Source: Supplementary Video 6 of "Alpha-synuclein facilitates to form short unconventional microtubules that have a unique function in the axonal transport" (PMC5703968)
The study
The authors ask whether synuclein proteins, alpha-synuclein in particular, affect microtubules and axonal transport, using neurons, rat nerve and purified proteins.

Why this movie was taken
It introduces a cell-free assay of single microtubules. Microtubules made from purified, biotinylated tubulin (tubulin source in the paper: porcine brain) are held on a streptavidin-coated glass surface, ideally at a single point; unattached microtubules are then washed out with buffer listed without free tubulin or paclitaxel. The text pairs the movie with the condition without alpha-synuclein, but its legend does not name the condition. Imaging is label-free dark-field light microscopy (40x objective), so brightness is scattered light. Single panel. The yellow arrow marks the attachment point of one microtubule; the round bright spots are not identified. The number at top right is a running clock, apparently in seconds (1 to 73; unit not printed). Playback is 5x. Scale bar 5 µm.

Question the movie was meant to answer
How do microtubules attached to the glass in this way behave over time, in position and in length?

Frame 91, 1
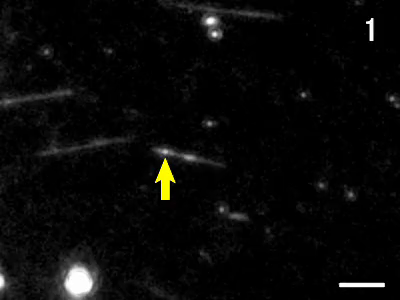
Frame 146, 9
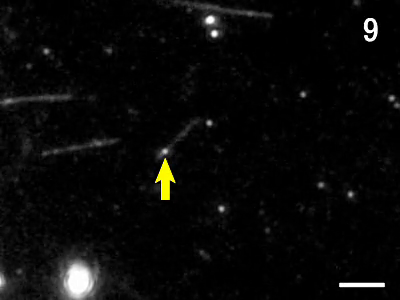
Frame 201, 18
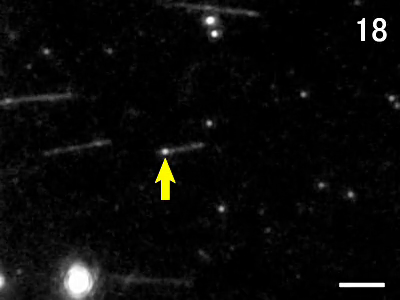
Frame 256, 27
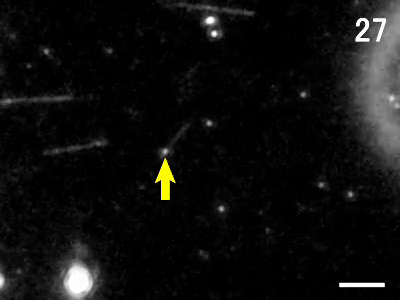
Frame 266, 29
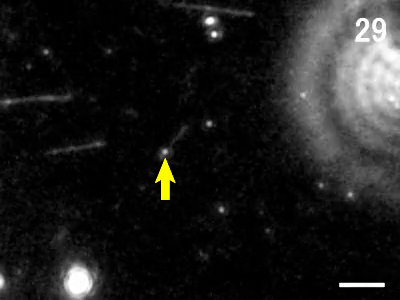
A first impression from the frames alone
A fixed bright node marks where the eroding end slows, and the node vanishes as the end passes it. Seen: a brighter node stays at one place on the neighbour from about clock 4 to 38 while the end nearby retreats toward it. The end covers roughly the first micrometre quickly. It creeps from about 18 and sits at or within a few tenths of a micrometre of the node between about 34 and 40. By 44 the end lies clearly behind the node's position, the node is gone for the rest of the movie, and loss is faster until about 48–50. Established: microtubule-bound material, lattice defects and surface links can slow or pause shrinkage in other assays. Inference: the node may be a biotin–streptavidin contact, bound tubulin aggregate or stabilised segment that holds the end briefly and is then released. Against a simple roadblock, the slowdown begins more than 1 µm before the node, a later slow phase at about 59–68 has no visible node, and glare covers part of the passage at 38–43.

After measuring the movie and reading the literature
Bright spot not shown to stall shrinking microtubule
In this one movie, two bright spots on two shrinking microtubules each disappeared as the filament's end passed, but none of the five distinct slowdowns measured on those two ends sat at a spot, although glare hid part of both passages.

The test this claim needs came out against it. Over the two microtubule ends in the movie that pass a strong bright node, 0 of 5 slow episodes lie within half a micrometre of the node, although one on the top rod is borderline at 0.54 µm. Speed near the node is no lower than elsewhere (60 against 56 nm/s, and 95 against 79), and randomly shifted node positions do as well in 54% and 81% of cases. Glare hides part of both passages, so a brief hold there remains untested.

What is seen is simple. On the rod beside the arrowed one, a node twice as bright as the lattice keeps its place from clock 2 to 38 and is essentially gone after 45. It fades before the short defocus at 43.5. A faint spot left nearby is half a micrometre to the side, with a bulge there earlier, so it is not the node left behind. The top rod's node also vanishes as its end passes, making 2 of 2 in this movie.

The neighbour's end runs at 174 nm/s, drops to 34 while still more than 1 µm away, rises to 78 on approach, reads 38 (11-58) beside the node, then about 117, and is slowest, 17, almost 2 µm beyond it. The reading beside the node favours a hold, but a simulated steady end passing material that outlasts it gives the same slow-then-fast step. The left end of the same rod also favours the idea: it slows near a weaker bright patch, though with only four comparison positions and with five of its eight slow episodes farther away.

Cause and identity are untested. The arrowed rod slows at clock 22-28 with no node noticed near its tip, and its direction is frozen from 27 to 34. Contact with the glass is possible, but the neighbour's wobble shows no pin at the node. A shared change is possible too, but speeds do not correlate significantly. In movie 7, control rods shrink without comparable nodes, and one E46K end pauses well short of its node.

The paper pools one velocity per microtubule; nothing I read or saw in Fig. 5a-k, S8 or S9 describes nodes or pauses. Panels 5l-p were not in the supplied file. The nearest known result is slowing at GMPCPP islands. I favour uneven shrinkage of a partly stabilised filament (about 65%) over a node that holds the end (about 10%). This covers two nodes in one movie and no wider group.

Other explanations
1. The node is a contact or aggregate that briefly holds the end (about 10%, lowered after). For: 38 nm/s (11-58) at clock 33.5-38.3, then faster loss; left end slow near the patch at s = 26; top rod's longest dwells, 9.8 and 8.0 s per 0.5 µm, just before and at its node, with clock 33.5-42 interpolated. Against: 0 of 5 slow episodes within 0.5 µm; near-node speeds not lower with the template (60 against 56) or on the top rod (95 against 79).
2. Brighter lattice or bound material with no kinetic effect, the slow-then-fast step being a tracking effect (about 15%). For: simulation in a check. Against: it does not explain the pauses elsewhere, which need another cause.
3. Shared change in conditions, such as washout, temperature or the passing particle (about 7%). For: neighbour, top, arrowed and left ends each have a slow episode starting between clock 22 and 26. Against: speeds do not correlate significantly (n = 9 windows, rho -0.35 to 0.5) and later episodes differ.
4. Glare, drift, focus or repeated frames (about 3%). Against: spots hold within about 1 px outside the defocus, and no static frame pairs after frame 91. Glare does hide clock 38-44.

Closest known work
Nearest, PMC3260198 (opened): GMPCPP-containing islands slow shortening from 0.49 to 0.16 µm/s; GTP islands are called "speed bumps". Same: speed of a shrinking end varies along one lattice. Differs: labelled, known islands.
PMC7423891 (opened): mixed GMPCPP lattices shrink with interruptions, e.g. every 1.2 µm for about 7.8 s at 40%. Same: pauses of similar scale. Differs: no paclitaxel, no visible node.
PMC3921467 (opened): GDP microtubules on a rigor-kinesin surface shrink about 60 times slower. Differs: dense kinesin, not sparse biotin.
PMC5515574 (opened): says multiple biotin-avidin bead bonds seem to restrict protofilament curling. Differs: laser-trap bead.
PMC8213705 (opened): vimentin stabilises microtubules without changing depolymerisation rate.
Left as new: only that 2 dark-field nodes in one movie disappear as the end passes. I found no report of this in my searches, but it is expected of anything bound to the lattice.

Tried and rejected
Slowing at nodes, shifted-position test: not supported for 2 of 2 strong nodes; the weaker left-end patch goes the other way with only 4 shifted positions. Node left on glass: residual spot is off axis with a bulge there earlier. Node as a pin: no minimum in wobble. Independent node amplitude fit: degenerate at clock 34-44, not used for speeds. Shared slowdown: not significant. Two early arrowed-rod trackers failed, replaced in a check. Movie 7: two control rods tracked at both ends, mostly 110-500 nm/s after a slow start, with some 0 readings from coarse steps, and no comparable node; one E46K end comes within about 0.5 µm of a bright node as the clip stops, at 73 nm/s; other E46K tracks (E2, E3) were unreliable.

